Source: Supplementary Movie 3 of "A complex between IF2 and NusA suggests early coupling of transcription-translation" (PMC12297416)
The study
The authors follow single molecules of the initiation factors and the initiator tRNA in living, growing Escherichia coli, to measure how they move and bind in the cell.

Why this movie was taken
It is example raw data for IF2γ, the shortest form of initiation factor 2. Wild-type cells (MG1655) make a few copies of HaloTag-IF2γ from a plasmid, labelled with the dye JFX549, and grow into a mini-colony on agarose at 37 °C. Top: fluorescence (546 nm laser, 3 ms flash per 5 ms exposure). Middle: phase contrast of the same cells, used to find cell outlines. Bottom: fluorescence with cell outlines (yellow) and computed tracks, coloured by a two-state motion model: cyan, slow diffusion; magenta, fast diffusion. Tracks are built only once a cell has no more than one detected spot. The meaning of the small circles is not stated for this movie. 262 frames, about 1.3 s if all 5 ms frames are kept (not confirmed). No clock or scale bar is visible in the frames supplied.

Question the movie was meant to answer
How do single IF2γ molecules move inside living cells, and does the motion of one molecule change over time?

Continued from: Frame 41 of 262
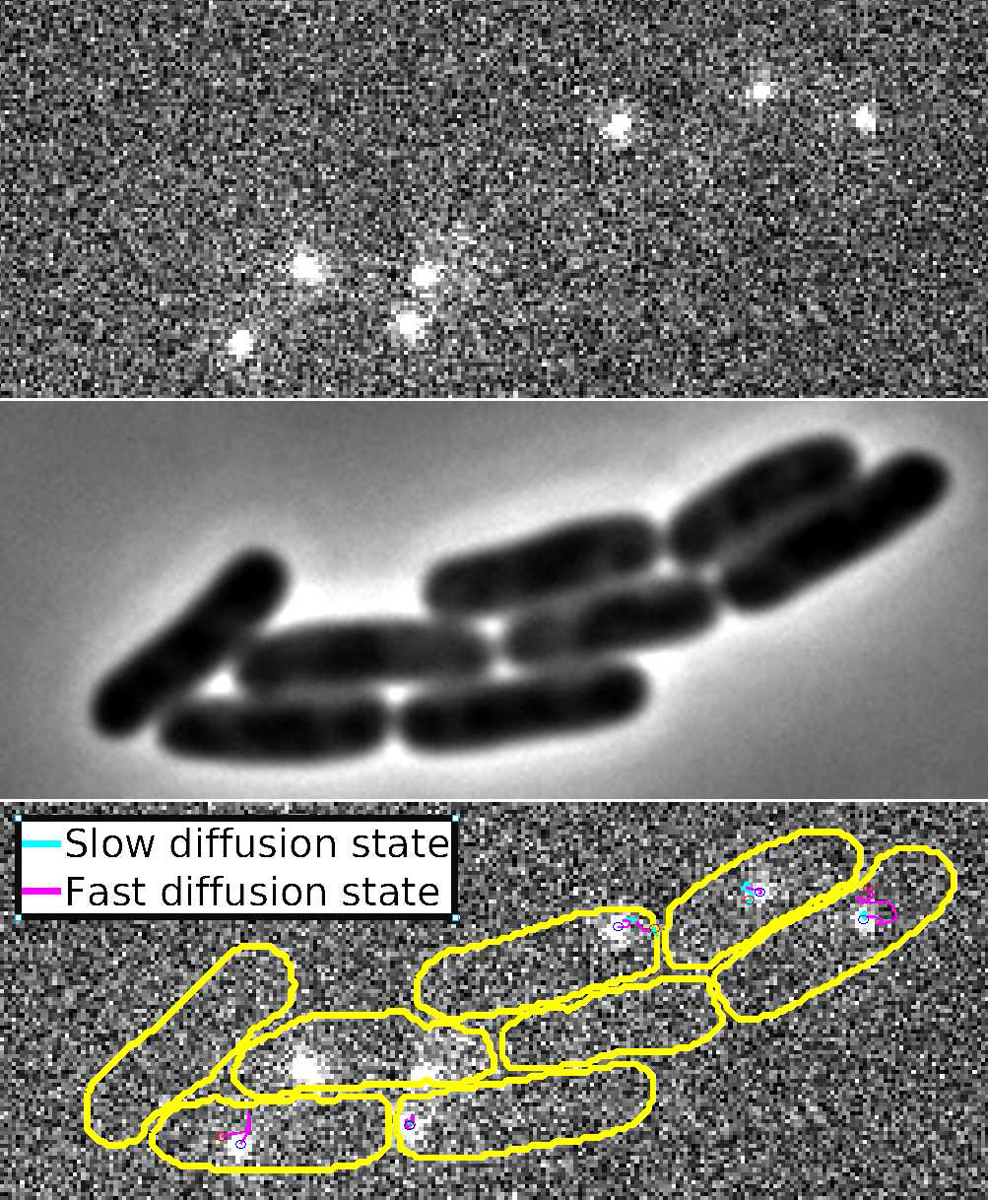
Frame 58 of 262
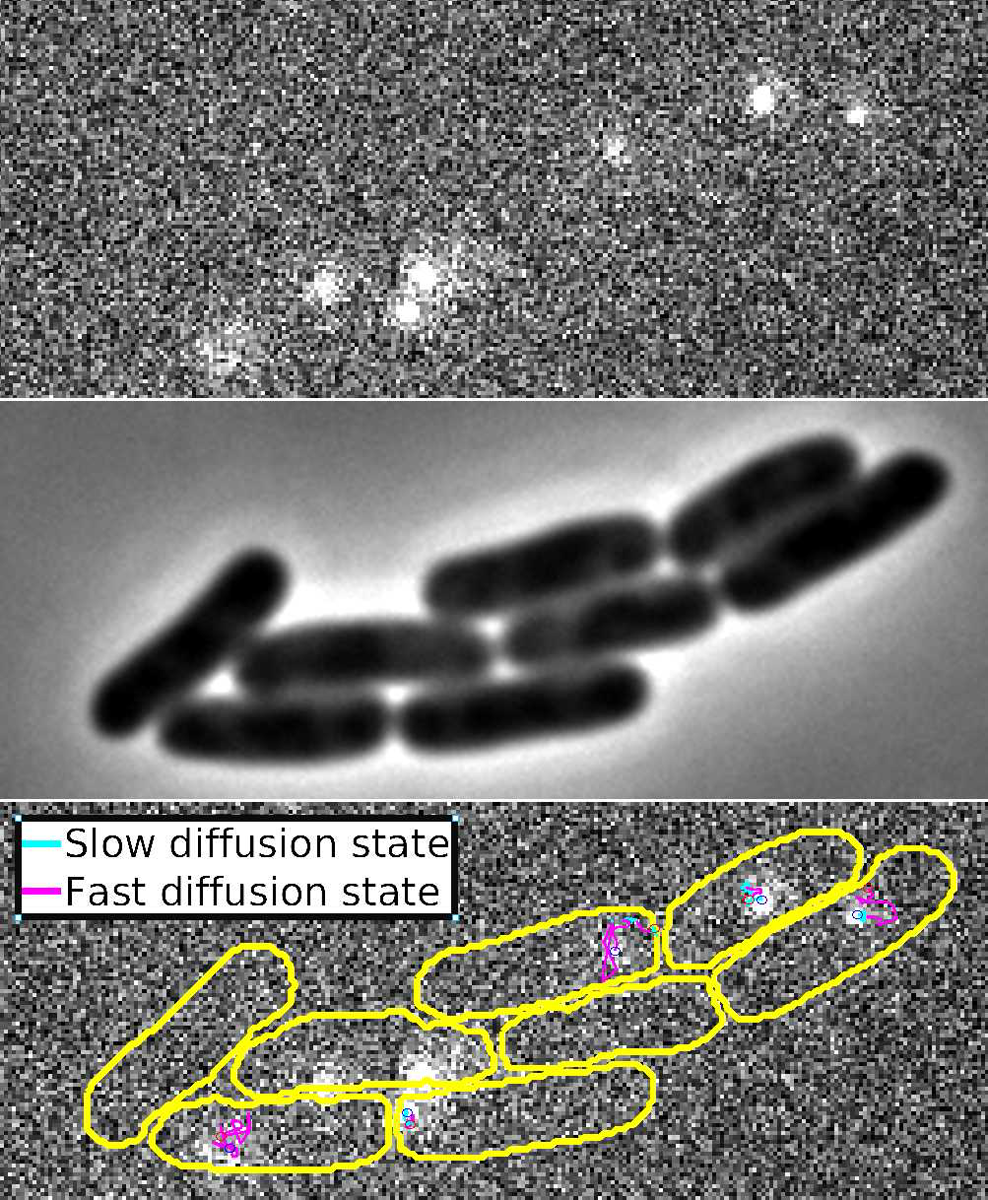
IF2γ molecules in neighbouring cells now contrast sharply over about 85 ms. The molecule that had crept inward from the pole breaks into free movement: it crosses most of the cell's width and turns back, labelled fast, before blurring. Its earlier slow stretch was therefore probably brief binding or a chance pause. The lower left molecule retraces one region in fast steps, mostly compact, then smears, as expected of undirected diffusion.

The rightmost molecule remains slow and nearly fixed, now for about 220 ms at one site, which supports lasting attachment to something large. The upper right one also stays close to its old site despite some fast-labelled steps, so my suggestion of release now looks weak. The lower right molecule remains confined and regains a slow label.

In the three-spot cell, one molecule spreads into haze for several frames, then sharpens nearby, while its neighbour holds still. The haze beside that neighbour briefly condenses, strengthening the case for a third, mobile molecule. The central cell stays empty, favouring bleaching.

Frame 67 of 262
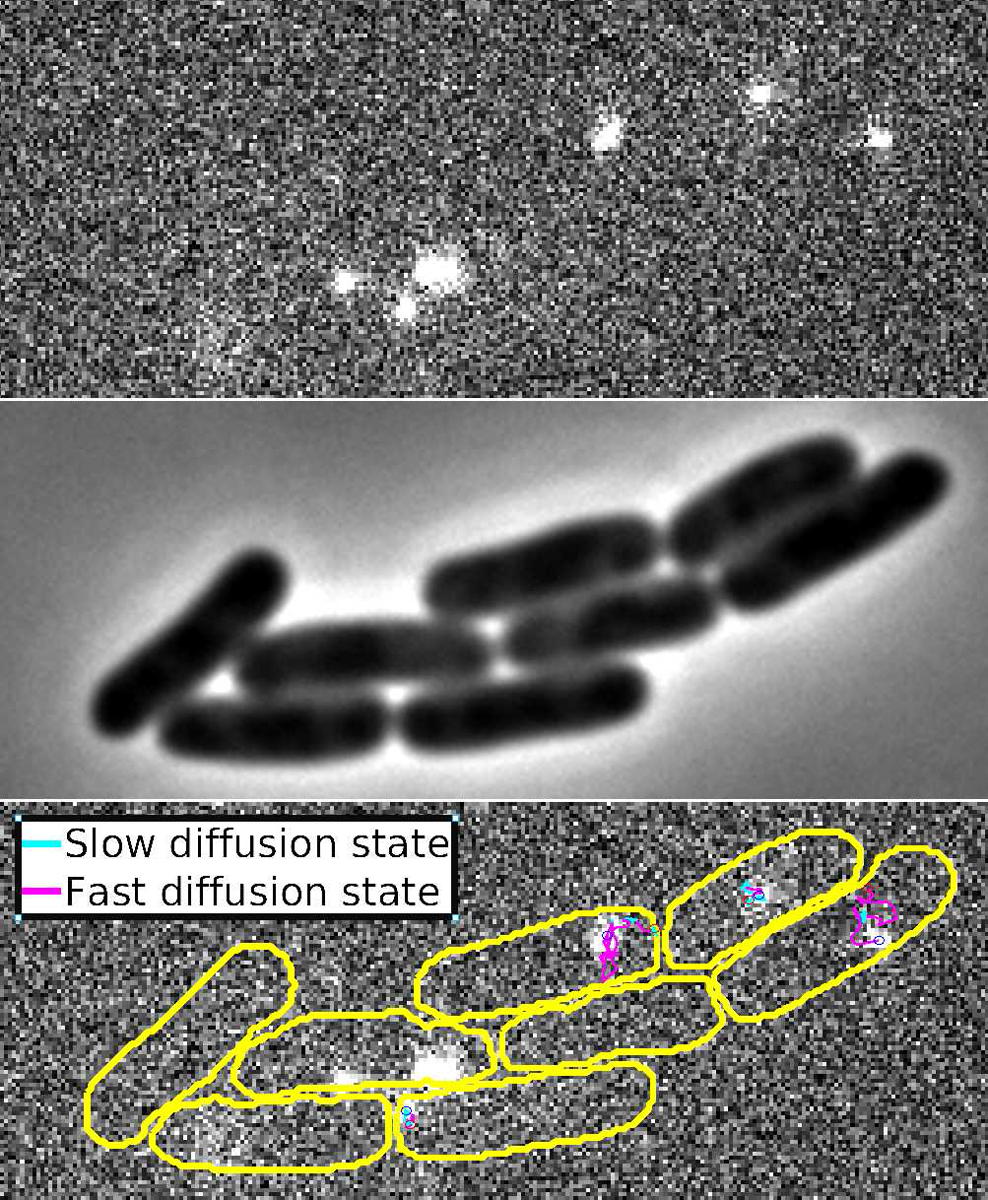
The rightmost IF2γ molecule now appears to leave its long slow state, the clearest candidate for release so far. After about 240 ms nearly fixed, it dims for a few frames, then sharpens about a third of a cell width away, and its track changes from slow to fast. It probably dissociated from a large partner, perhaps a 30S subunit or initiation complex. Unlike the upper right molecule, which remains slow at its old site, it really changed position, so defocus alone is a poor explanation.

The lower left molecule stays compact for several frames, then spreads into haze and loses its track. The haze is far too broad to be a 3 ms motion smear and stays close to one place, so the molecule has probably dropped out of focus rather than sped up. The former pole molecule loiters within the region it had explored, still labelled fast.

In the three-spot cell, the haze beside the fixed molecule condenses into a second spot touching it for about 30 ms, firming up the case for a third molecule. The other one blurs, then sharpens farther along the cell.

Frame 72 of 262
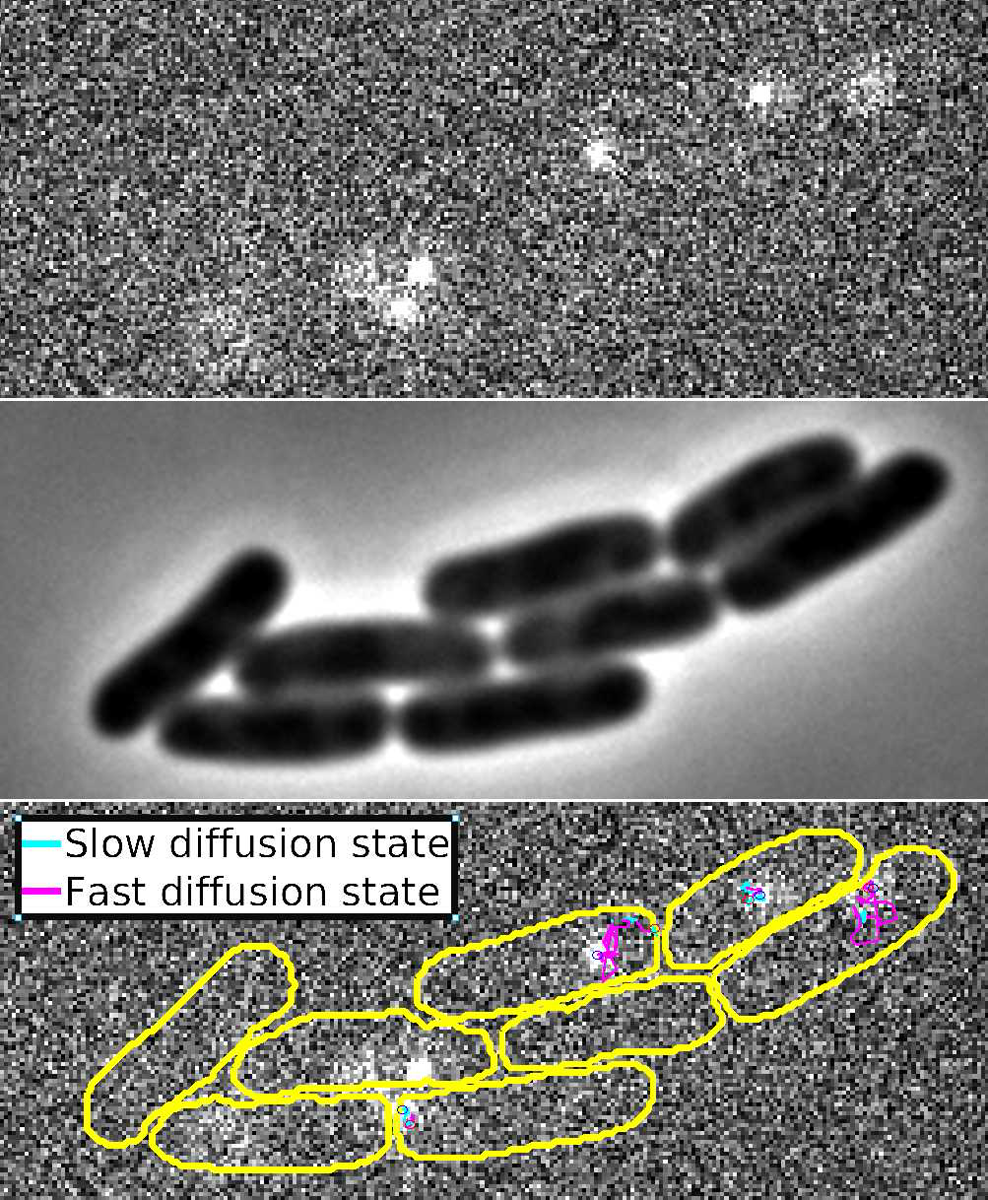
IF2γ in the rightmost cell now moves as a free factor would, which strengthens the case that it was released from a large partner. Over about 25 ms it steps back past its former binding region toward the cell edge, then smears for about three frames. Its new track segments are all fast, so it did not simply rebind at the old site. The upper right molecule stays compact and nearly fixed, probably still attached.

In the three-spot cell, the molecule farther along stays compact for about three frames, then blurs, probably as it leaves focus. The touching pair abruptly becomes one compact spot in the last frame. The lost partner may have bleached or moved out of focus, adding to that haze; the surviving spot's identity is uncertain.

The former pole molecule steps back across its cell, still fast. The lower left one remains haze centred on the same spot, so it is out of focus and has hardly moved sideways. The lower right one stays confined.

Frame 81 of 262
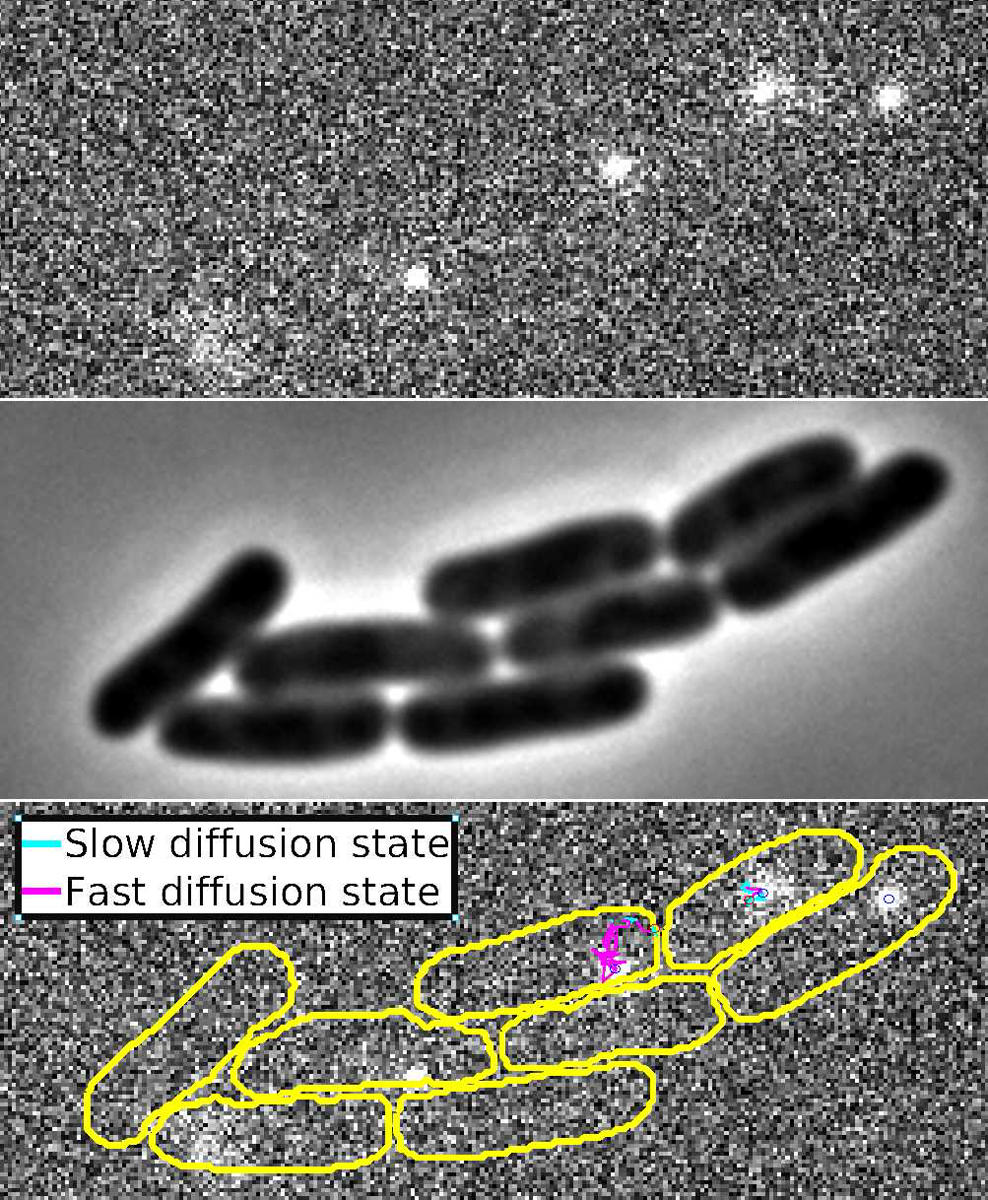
IF2γ in the rightmost cell keeps diffusing over about 45 ms: it changes place and moves in and out of focus between flashes, breaking its track, and it finally sharpens nearby as the start of a new detection. It has not settled back into its long slow state.

In the three-spot cell, the mobile molecule also condenses briefly twice with haze between. These sharp moments show when it is in focus, not that it has paused or bound. It is then lost from view, through bleaching or defocus, leaving one nearly fixed molecule, so this cell could now become trackable.

The lower right molecule, confined since the start, stays compact until it disappears with its track, and no clear haze replaces it. Its dye probably bleached, so its attachment may have outlasted observation.

The upper right molecule remains near its old site, although its image broadens. The lower left one is still a broad haze centred on one place. The former pole molecule now jitters in a small area despite its fast label, perhaps a brief contact or chance lingering.

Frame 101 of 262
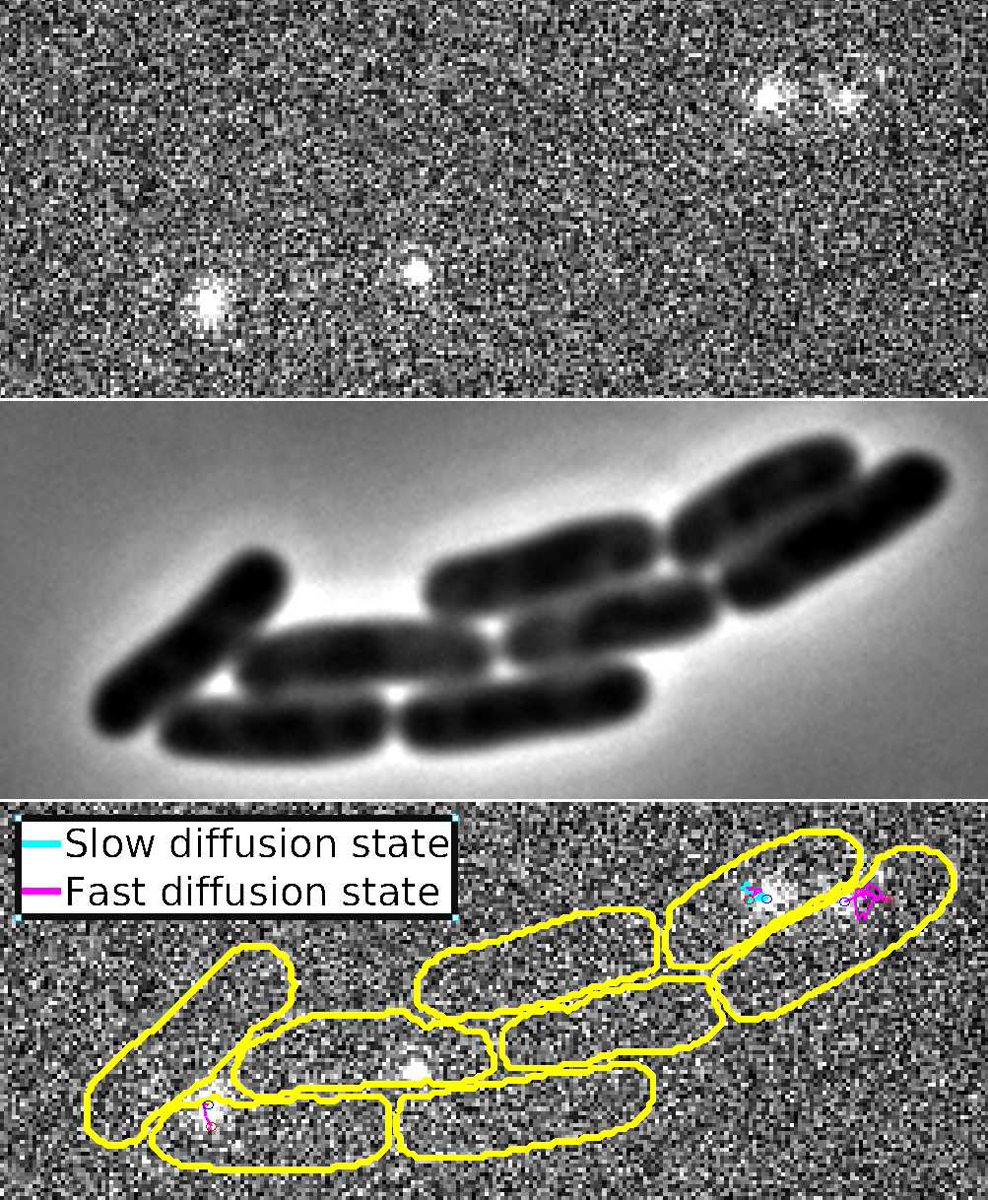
IF2γ in the lower left cell returns to focus after more than 150 ms as a haze broader than the cell. That haze was centred on almost the same place throughout, wandering by only about a tenth of a cell width, and the bright compact spot that now appears starts there before shifting toward the cell edge. A freely diffusing factor would have roamed much farther, so the molecule was probably confined or attached while out of focus. Its short new track is nevertheless labelled fast.

The rightmost molecule stays compact more often than before, yet wanders over about half the cell width with an all-fast track, so it has not rebound stably since its apparent release. The upper right molecule still holds its site, close to half a second after the start, with mostly slow segments.

The former pole molecule lingers, steps back toward the pole, then vanishes with its track and leaves no clear haze, so its dye probably bleached.

In the former three-spot cell, the lone molecule stays nearly fixed but untracked, contrary to my expectation. A second, undetected molecule may remain.

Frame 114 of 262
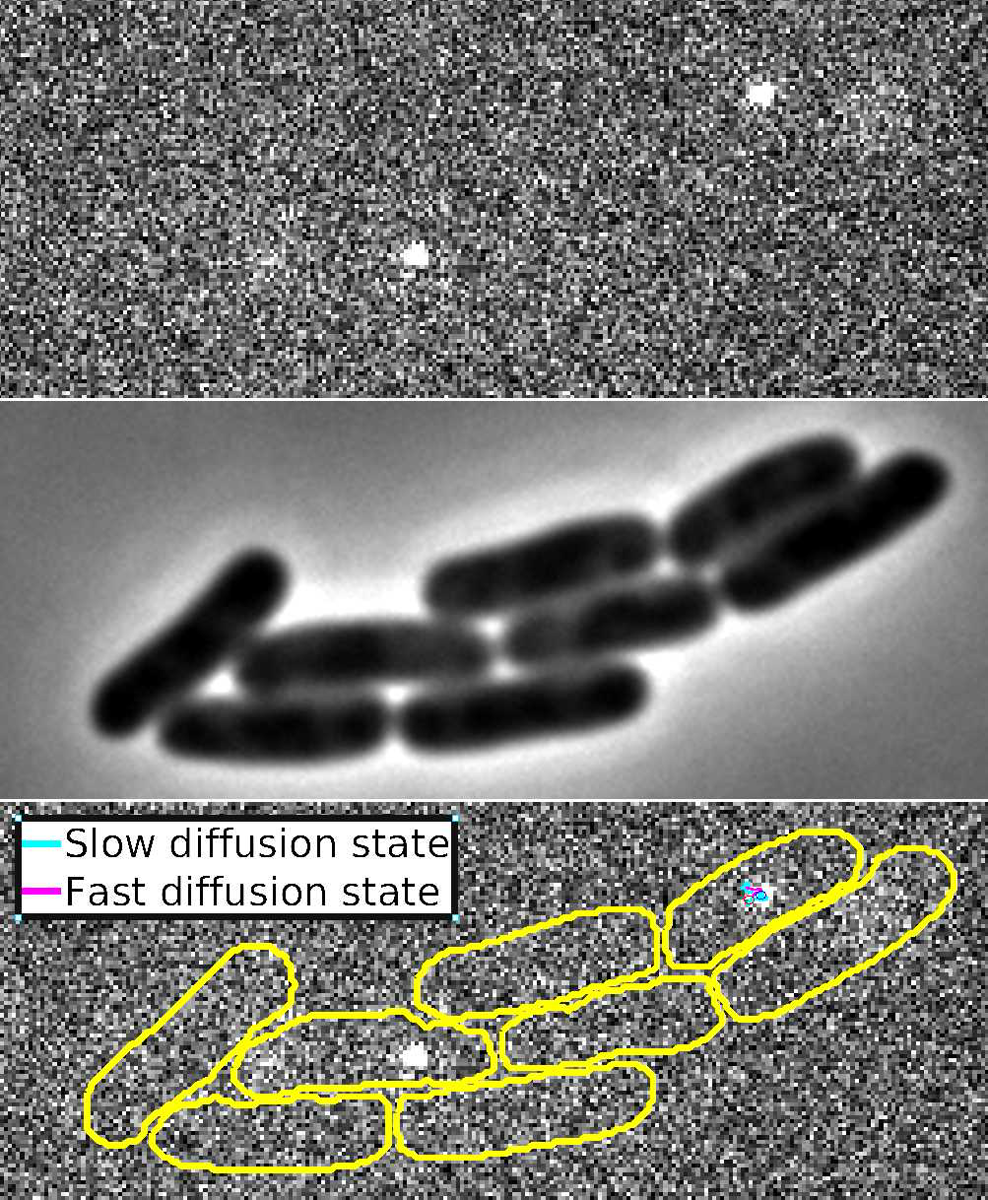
IF2γ in the rightmost cell stays mobile and then leaves focus: its molecule steps around within part of the cell as a compact spot for about 30 ms, then spreads into a haze as broad as the cell or broader and loses its track. Such a haze reports its depth rather than its speed, so how it moves from here is not shown. It has shown no lasting rebinding since its apparent release.

In the former three-spot cell, a faint second signal condenses briefly toward the other end, then returns to haze. The mobile molecule lost earlier probably had not bleached, and its intermittent return may explain why the cell remains untracked. Its neighbour stays compact while creeping about a fifth of a cell width, which fits attachment to a large complex that itself moves slowly.

The lower left molecule vanishes with its track soon after coming into focus, and no clear haze follows. Its dye probably bleached or went dark. The upper right molecule sharpens at its old site, still mostly slow, so attachment remains the best explanation.

